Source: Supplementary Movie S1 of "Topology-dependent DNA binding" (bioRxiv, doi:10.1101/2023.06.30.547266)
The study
The authors model and measure how small molecules that slip between DNA base pairs (intercalators) bind to DNA whose ends are free to rotate or are topologically closed. They use plasmids in bulk and single DNA molecules on a surface. No cells are involved.

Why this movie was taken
It is part of the single-molecule assay, negatively supercoiled case. A 42 kbp linear DNA was stained with SYTOX Orange at 250 nM, attached at both ends to a passivated glass surface through multiple biotin-streptavidin bonds so that it cannot rotate freely, then imaged at 50 nM dye. Lowering the dye after attachment makes the DNA negatively supercoiled. SYTOX Orange fluoresces when intercalated, so intensity reports bound dye. Continuous 561 nm laser light excites the dye and is also used to nick the DNA (cut one strand). Single panel, false colour, apparently dark blue (low) to yellow (high). The clock is in seconds, 0.0 to 79.8 s, about 0.2 s per distinct frame. No scale bar is visible in the frames supplied.

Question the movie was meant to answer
How do the amount and the distribution of dye fluorescence along a tethered DNA molecule behave over time under continuous illumination?

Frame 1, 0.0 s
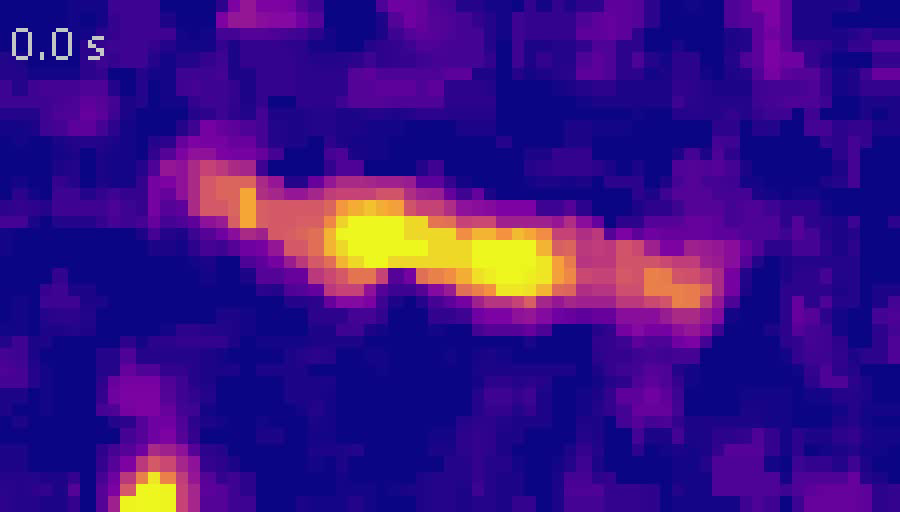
The system is one 42 kbp DNA molecule held by both ends on glass, with SYTOX Orange exchanging between solution and the gaps between its base pairs. Each intercalated dye unwinds the helix slightly. Because several biotin-streptavidin bonds hold each end, the DNA cannot swivel, so its linking number stayed fixed when the dye was lowered from 250 to 50 nM. Dye that left took its unwinding with it, and the helix became negatively supercoiled. That stress can coil the DNA into plectonemes, where the duplex wraps around itself, and it should also favour dye binding, since intercalation relieves it. A laser-induced nick would let one strand swivel about the other, removing the supercoils and probably some of the dye.

At 0.0 s the molecule spans its two anchors as a continuous, slightly bent line, so dye is bound along its whole length. Two foci near the middle outshine the flanks, which suggests extra DNA gathered there, probably as plectonemes, as expected for an intact supercoiled molecule. Slack DNA bunched by thermal motion could look similar in one frame, and the display saturates at the peaks, hiding their true height. Whether the foci wander, and whether they vanish abruptly, will be the test. The separate bright spot nearby is probably another DNA molecule or a dye aggregate.

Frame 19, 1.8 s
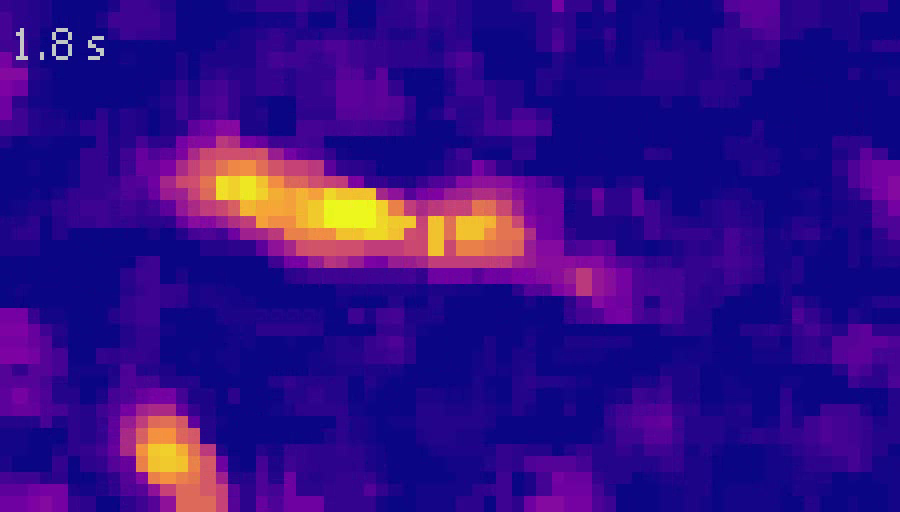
The DNA keeps redistributing its length between two mobile dense regions, as expected if it is still torsionally closed and its negative supercoils are held in wandering plectonemes. The two foci draw apart by 0.6 s, leaving only dim duplex between them. They then trade rank: the second is brighter at 1.2 s, the first again at 1.6 s. By 1.8 s, bound dye is concentrated toward one anchor, with a new peak near that end, while the opposite arm is faint, probably because less DNA lies along it.

In other single-molecule work, plectonemes diffuse along DNA and also vanish at one site while growing at another, so this shuffling could be either. Slack DNA fluctuating thermally could still contribute. No abrupt, lasting loss of the foci appears, so there is no sign of a nick yet.

The neighbouring spot shifts and lengthens, which favours another flexible DNA molecule over a fixed aggregate.

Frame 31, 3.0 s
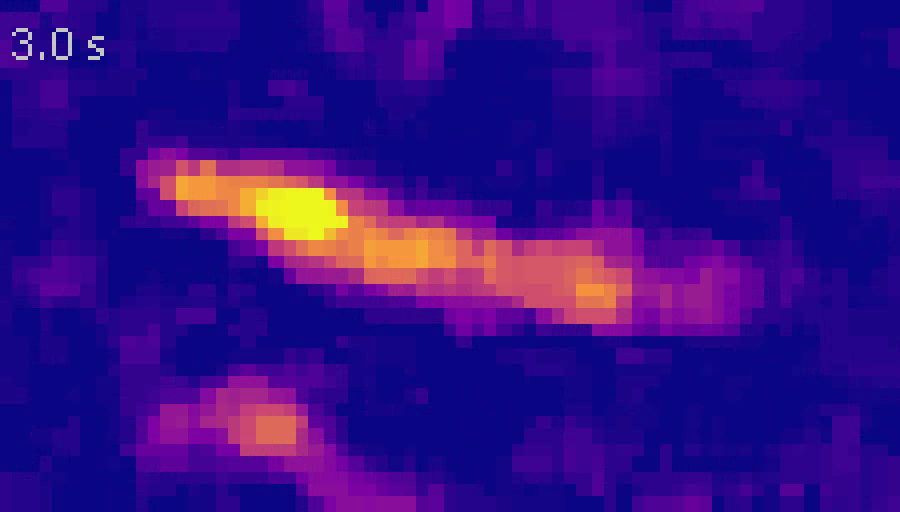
The DNA keeps shifting its stored length between a few dense regions, and it still behaves like a torsionally closed molecule. The crowding toward one anchor at 1.8 s was short-lived: by 2.0 s the peak near that end is gone and two foci remain, the farther one brighter. That focus dominates through 2.4 s, when only faint duplex links the pair. Both are strong at 2.6 s, then the balance tips toward the first. By 3.0 s the first is the only saturated focus, and the second has given way to weaker, broader density along the far arm.

One focus fading while the other stays strong is what plectonemes exchanging writhe through the intervening twist would probably produce, although slack moving thermally remains possible. A nick should remove supercoils from the whole molecule, so the surviving focus argues against one, but does not exclude it.

The neighbour changes shape and stretches out, again like flexible DNA.

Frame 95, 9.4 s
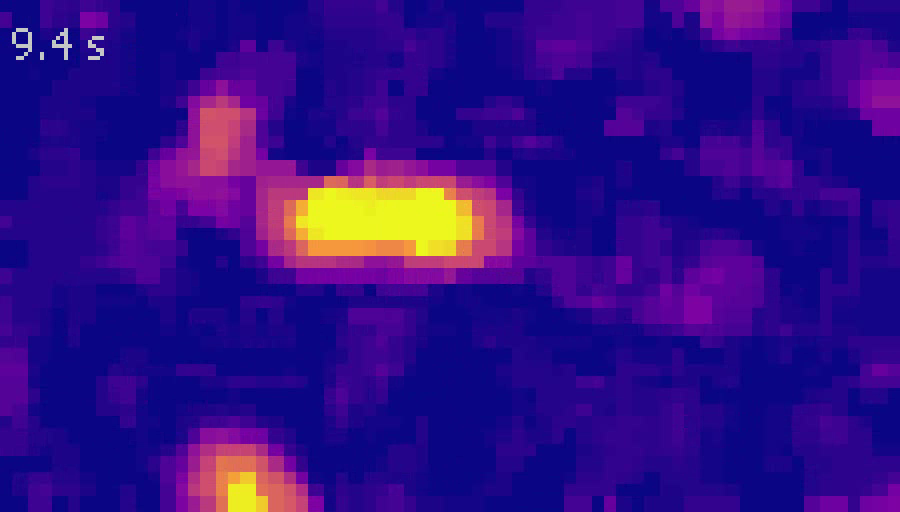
The tethered DNA keeps moving its stored length from place to place and ends with most bound dye gathered in one dense region, so it has not relaxed as a nicked molecule should. It first spreads out, with no saturated focus at 3.2 s, but 0.2 s later dye is concentrated beside the near anchor, and by 3.6 s a compact focus sits there. A flattening that reverses this fast cannot be a nick. The density stays close to that anchor until about 5.2 s, beside a weaker patch farther along. It is split between two foci by 6.2 s, mostly central at 7.2 s, weak and divided at 8.0 s, and again in two close foci at 8.4 s. By 9.4 s these have become one elongated, saturated cluster, while both flanks are faint.

Plectonemes meeting and pooling their writhe would probably do this; merging also saves the cost of an extra end loop. Slack gathered by thermal motion could contribute. Loss of one attachment or a double-strand break might also darken an arm, but the cluster sits between the anchors and faint signal persists near both, so whether the arm refills will tell. The summed dye signal shows no lasting change, although saturation hides the tallest peaks.

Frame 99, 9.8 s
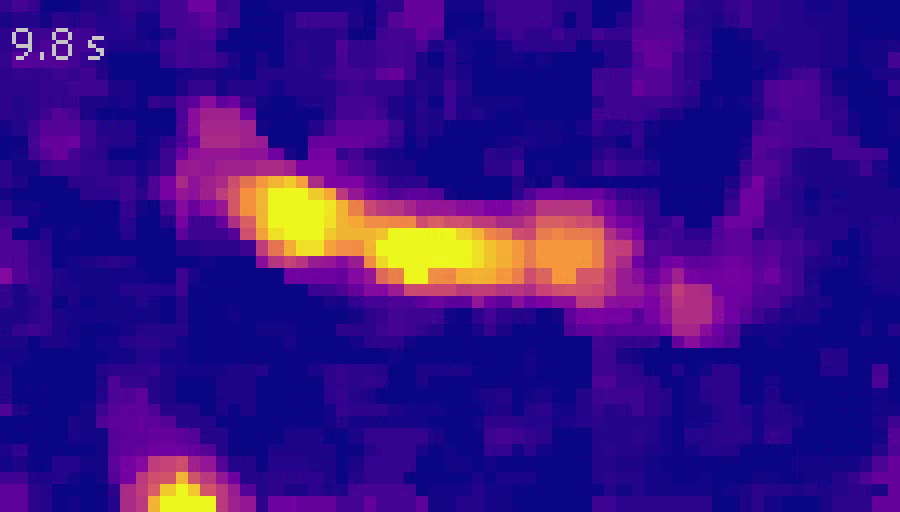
The DNA spreads its gathered length back out, and the far arm refills, so the molecule is still continuous and held at both ends. That argues against the detachment or double-strand break raised at 9.4 s. The single cluster resolves into two foci by 9.6 s, with only weak dye signal beyond them. By 9.8 s the second focus has lengthened toward the far anchor, a third dense region has appeared on that arm, and a small spot marks the DNA near the anchor.

If the cluster was pooled plectonemes, the pooling lasted only a fraction of a second, and its writhe has probably been divided again among several smaller coils. The third region builds up within about 0.2 s, which would suit either a plectoneme growing at a new site or a fluctuation of slack DNA. A nick could also let the DNA spread, but two foci remain saturated, so only a lasting even profile would support one.

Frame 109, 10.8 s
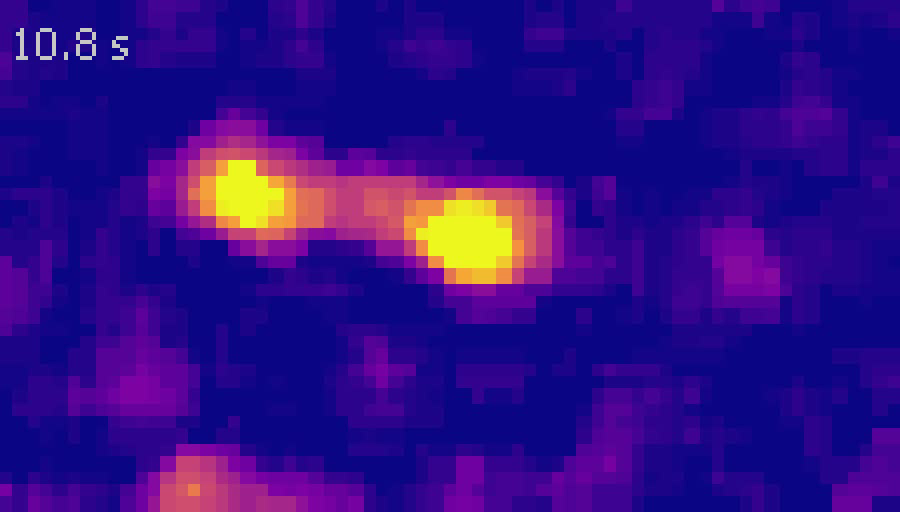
The DNA soon loses the third dense region on its far arm and pools its dye-bound length into two compact foci, so it still looks supercoiled and un-nicked. By 10.0 s that region has thinned into weak signal reaching toward the far anchor. The first focus has also spread out toward its own anchor, leaving only the central focus saturated. The first focus is compact again at 10.2 s, broad at 10.4 s, and strong close to the near anchor at 10.6 and 10.8 s, while the far arm dims.

The two foci behave differently. The central one lasts the whole second and drifts slightly toward the far arm, as a diffusing plectoneme would. The other loosens and tightens while stepping toward its anchor, from about a fifth to a tenth of the way along the span. The intermediate positions suit a coil sliding and changing size better than writhe lost at one site and regrown at another, although moving slack could do the same.

At 10.8 s the far arm is barely above background. It refilled after similar dimming at 9.4 s, so thinly spread DNA is likelier than detachment.

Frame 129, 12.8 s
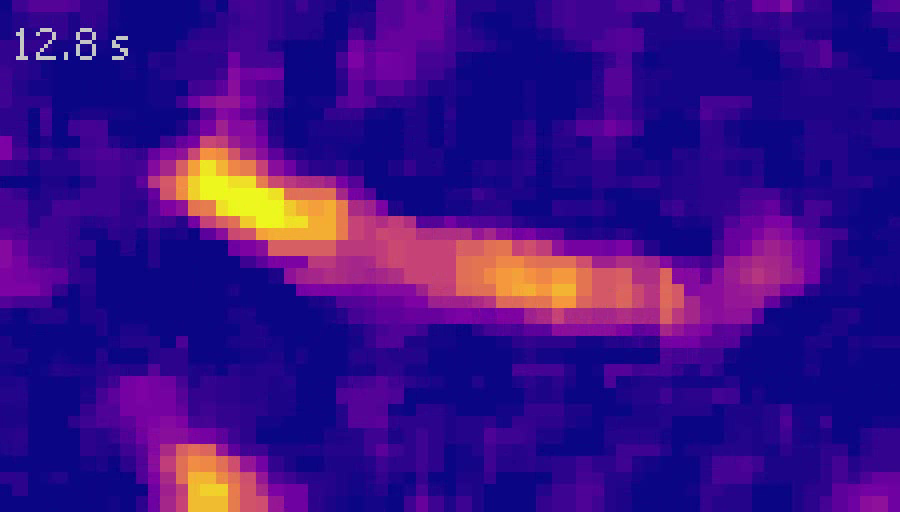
The DNA gives up its compact central focus twice, and by 12.8 s has spread much of its dye-bound length along the far arm. The two foci first draw together by 11.2 s. The central one then dissolves by 11.6 s into a graded tail, while the near focus stays saturated and broadens through 12.0 s. If these are plectonemes, the central coil probably passed writhe to its neighbour or broke into smaller, unresolved ones. Slack redistributing thermally could do the same.

A compact central focus is back at 12.4 s, with a weaker third region beyond it, so the first loss was not the permanent relaxation expected of a nick. By 12.8 s the near density has lengthened and the rest forms a moderate band reaching almost to the far anchor. This refilling supports the earlier reading that the faint arm was thinly spread, not detached.

The profile is now flatter, but still weighted toward the near anchor. A nick just before 12.8 s is possible; only persistent evenness would show it.

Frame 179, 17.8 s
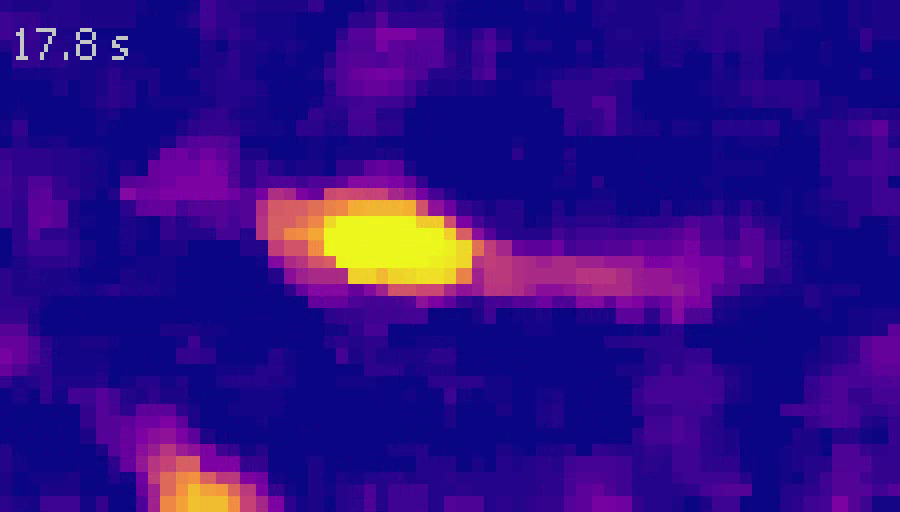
The DNA gathers its stored length back into one dense cluster, so the flatter profile at 12.8 s was a passing fluctuation, not relaxation by a nick. By 13.2 s compact foci have re-formed beside the near anchor and just past the middle. They join in one saturated band at 14.0 s, separate again at 14.4 to 14.8 s, and are rejoined by 15.2 s. The band is shorter at 16.0 s. At 17.2 s it divides briefly into two close foci, and by 17.8 s it is one large cluster nearer the near anchor, with both flanks faint.

Plectonemes meeting and pooling their writhe would probably do this, although slack could contribute. Torque should even out quickly along the helix, so the cluster is probably bright because more DNA lies there, not because dye binds more densely.

The pooling after 15.2 s outlasts the one at 9.4 s, but the split at 17.2 s shows that the coils can part and rejoin within a fraction of a second, or that two close coils were sometimes left unresolved.

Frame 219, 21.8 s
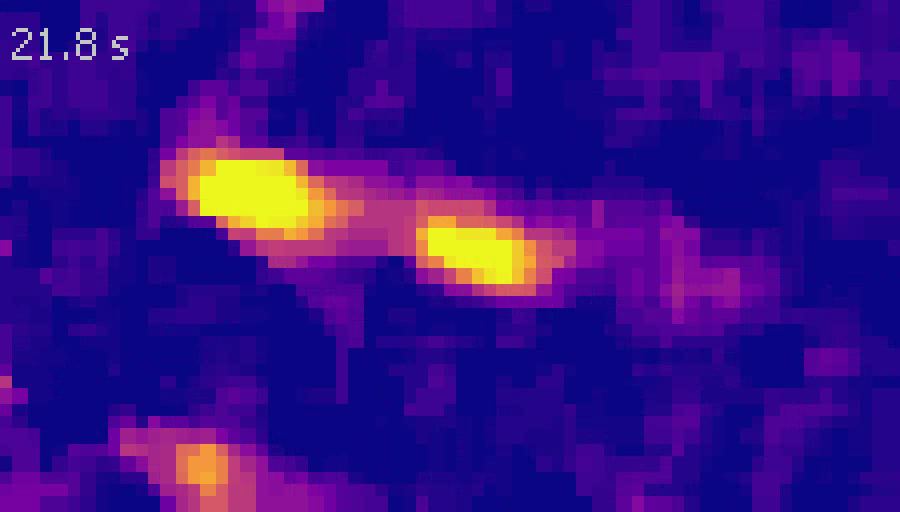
The DNA keeps most of its gathered length in one wandering dense region, then divides it between two, so it still shows no lasting relaxation from a nick. From 17.8 to about 20.4 s one saturated cluster dominates, drifting back and forth between about a quarter and half of the way from the near anchor, while weaker density comes and goes on both arms. Its movement has no steady direction, as expected of a plectoneme diffusing thermally, though fluctuating slack could also wander.

The cluster then becomes unstable. At 20.8 s the strongest density lies at the near anchor with a weaker peak in the middle, at 21.0 s two foci lie side by side, and at 21.4 s they are one broad cluster again. By 21.8 s a large saturated focus occupies the near-anchor end, with a second focus near the centre and moderate signal between them. Writhe probably passes to and fro between two coils within a few tenths of a second; a single coil changing shape is possible. The far arm is faint again, probably because its DNA is thinly spread.

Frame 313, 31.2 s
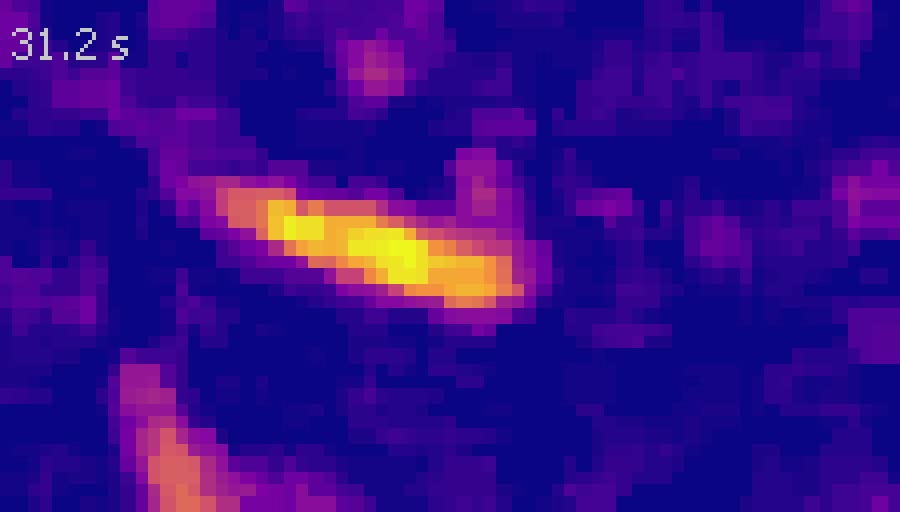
The DNA holds its stored length for several seconds in two coexisting dense regions, then pools it, as expected of two plectonemes trading writhe on a closed molecule. The pair at 21.8 s joins into one broad cluster near the near anchor by 22.8 to 23.4 s. From 23.8 to 28.2 s two foci are seen in nearly every frame, one about a fifth and the other about half of the way along. The first is the stronger until about 24.8 s and the second from about 25.4 s, so writhe has probably shifted between them. At 28.0 s both are saturated with almost no signal between, so the intervening duplex is probably thinly stretched. At 28.4 s they fuse into a long saturated band, and by 29.2 s they form one broad cluster, which then splits and rejoins closely spaced. Signal returns to the far arm at 26.4 and 28.0 s, so that end was still held then.

The profile flattens at 30.8 s, a strong focus is back at 31.0 s, and at 31.2 s the dye lies in a more even band that stops short of the dark far arm. That focus so shortly before favours a pause between coils over relaxation. A nick, or release of the far end, remains possible; refilling of that arm or compact foci returning would decide.

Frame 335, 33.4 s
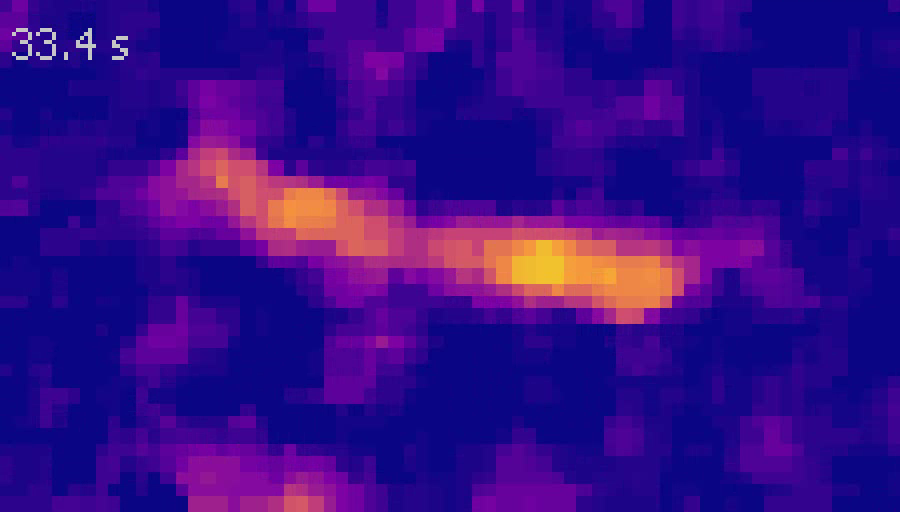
The DNA answers the question left at 31.2 s. A compact saturated focus is back near the centre by 31.6 s and the far arm refills, so the molecule was still held at both ends and had not relaxed.

The DNA then spreads its stored length in steps. The large focus is joined by a smaller one on the far arm at 32.4 s. By 32.8 s it has shrunk and lies nearer the near anchor, with density extending along the far arm. By 33.4 s two broad, unsaturated patches remain, the stronger on the far arm, with faint duplex reaching toward both anchors.

A large plectoneme losing writhe to several smaller coils would probably do this, as would slack redistributing. A nick is possible but poorly supported. It should release the extra dye that torsional stress had favoured, yet the summed dye signal at 33.4 s is within the scatter of the first 30 s, so the lower peaks reflect spreading rather than dye loss. Earlier flattening also reversed; continued absence of compact foci, with a lasting drop in signal, would be needed to show a nick.

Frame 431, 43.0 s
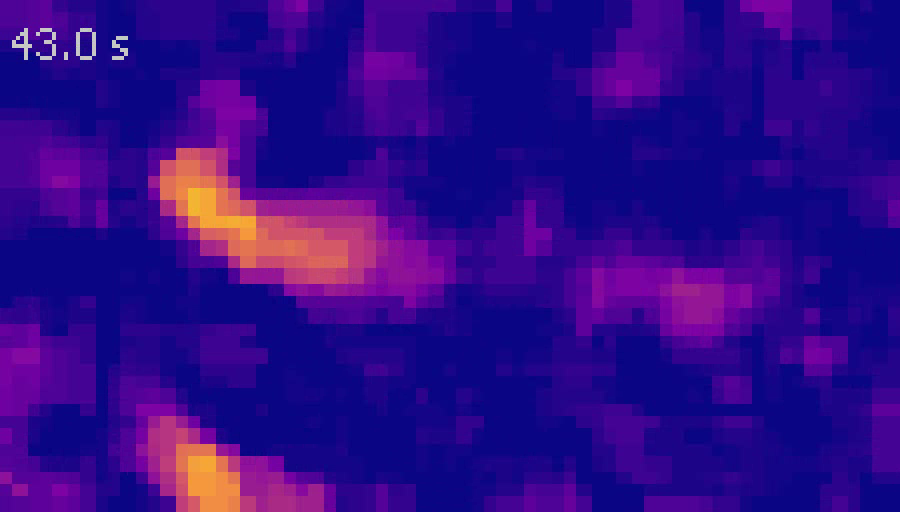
The DNA most likely takes a single-strand nick at about 42.2 to 42.6 s. Until then it behaves as a closed molecule: compact saturated foci return from 33.6 s, usually two, so the spreading at 33.4 s was not lasting relaxation. From 40.8 s a third focus lies near the far anchor and the stored length is divided among smaller foci, with no lasting loss of dye signal. At 42.2 s the central foci are gone and dye gathers beside the near anchor; between 42.4 and 42.6 s the summed signal drops abruptly, by about a third, and stays down through 43.0 s.

Loss of torsional stress should do both. Once one strand can swivel, plectonemes unwind and intercalation no longer relieves any stress, so the extra dye leaves. In other single-molecule work, photo-nicking of negatively supercoiled DNA likewise lowers SYTOX Orange fluorescence (PMC13365190). Dye excited by the laser probably cut the backbone.

The focus beside the near anchor still saturates at 42.8 s, so some writhe or bunched slack may remain there. At 43.0 s the middle is near background, with a curved segment at the near anchor and a weak patch toward the far one. A double-strand break or release of the far end could also give this gap; refilling would exclude a break.

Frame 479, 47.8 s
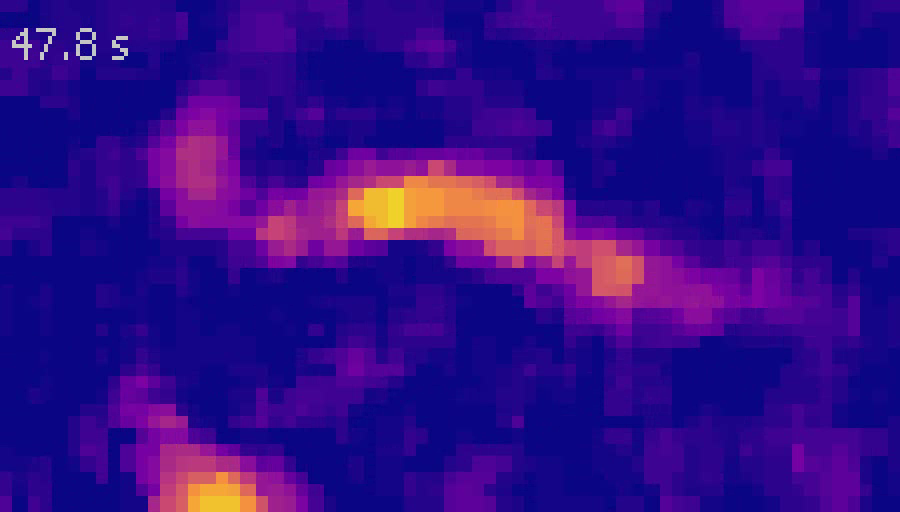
The DNA is still one molecule held at both ends: by 43.6 s dye signal again runs from anchor to anchor, so the gap at 43.0 s was a transient thinning or out-of-focus excursion, not a double-strand break. Another gap at 46.0 s refills by 46.2 s.

The summed dye signal stays about a third below its level before 42 s, which supports a single-strand nick: a fluctuation of slack would have recovered. The neighbour dims less, so a field-wide change does not account for it all.

The dye distribution settles more slowly than the total. Dye remains gathered beside the near anchor, where it saturates at 43.2 and 43.4 s and forms a compact spot at 44.6 s, and the near quarter of the span holds over 40% of the signal until about 47 s, against roughly 30% before. Bunched slack, a last coil or a segment held near the surface could do this. At 46.6 s two compact foci just saturate, but both have weakened by 46.8 s, so no lasting plectoneme is shown. By 47.8 s the middle arches to the opposite side from its earlier sag. Length released from plectonemes would become slack and fluctuate sideways like this.

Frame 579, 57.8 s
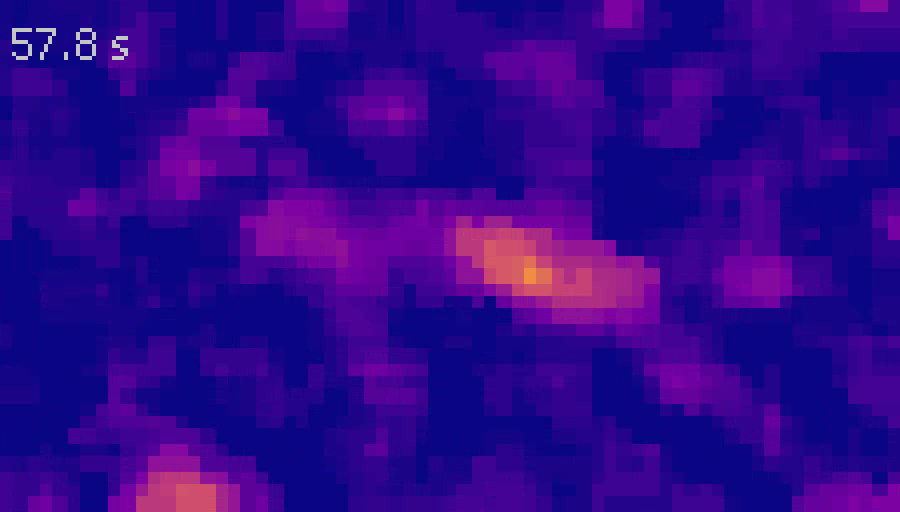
The DNA now behaves mostly like a relaxed, slack tether, which strengthens the case for a single-strand nick before this interval. No saturated focus forms. At 52.8 s dye runs almost evenly from anchor to anchor, as expected once one strand can swivel and the plectonemes unwind. That span also confirms that the molecule was unbroken then.

Patches still come and go: one beside the near anchor at 49.6 s, two modest ones at 54.4 s, and an elongated one toward the far arm at 56.0 and 57.8 s. Slack bunching thermally would explain these, though a small remaining coil is possible.

The summed dye signal averages a little under 60% of its level before 42 s, slightly below the preceding five seconds. It does not climb back, as it should if the drop near 42.4 s had been a focus excursion. The small further decline could be photodamage or dye loss, but the neighbour also dims between about 53 and 58 s, so focus probably contributes. At 57.8 s the near arm is weak but traceable, so a double-strand break is not supported.

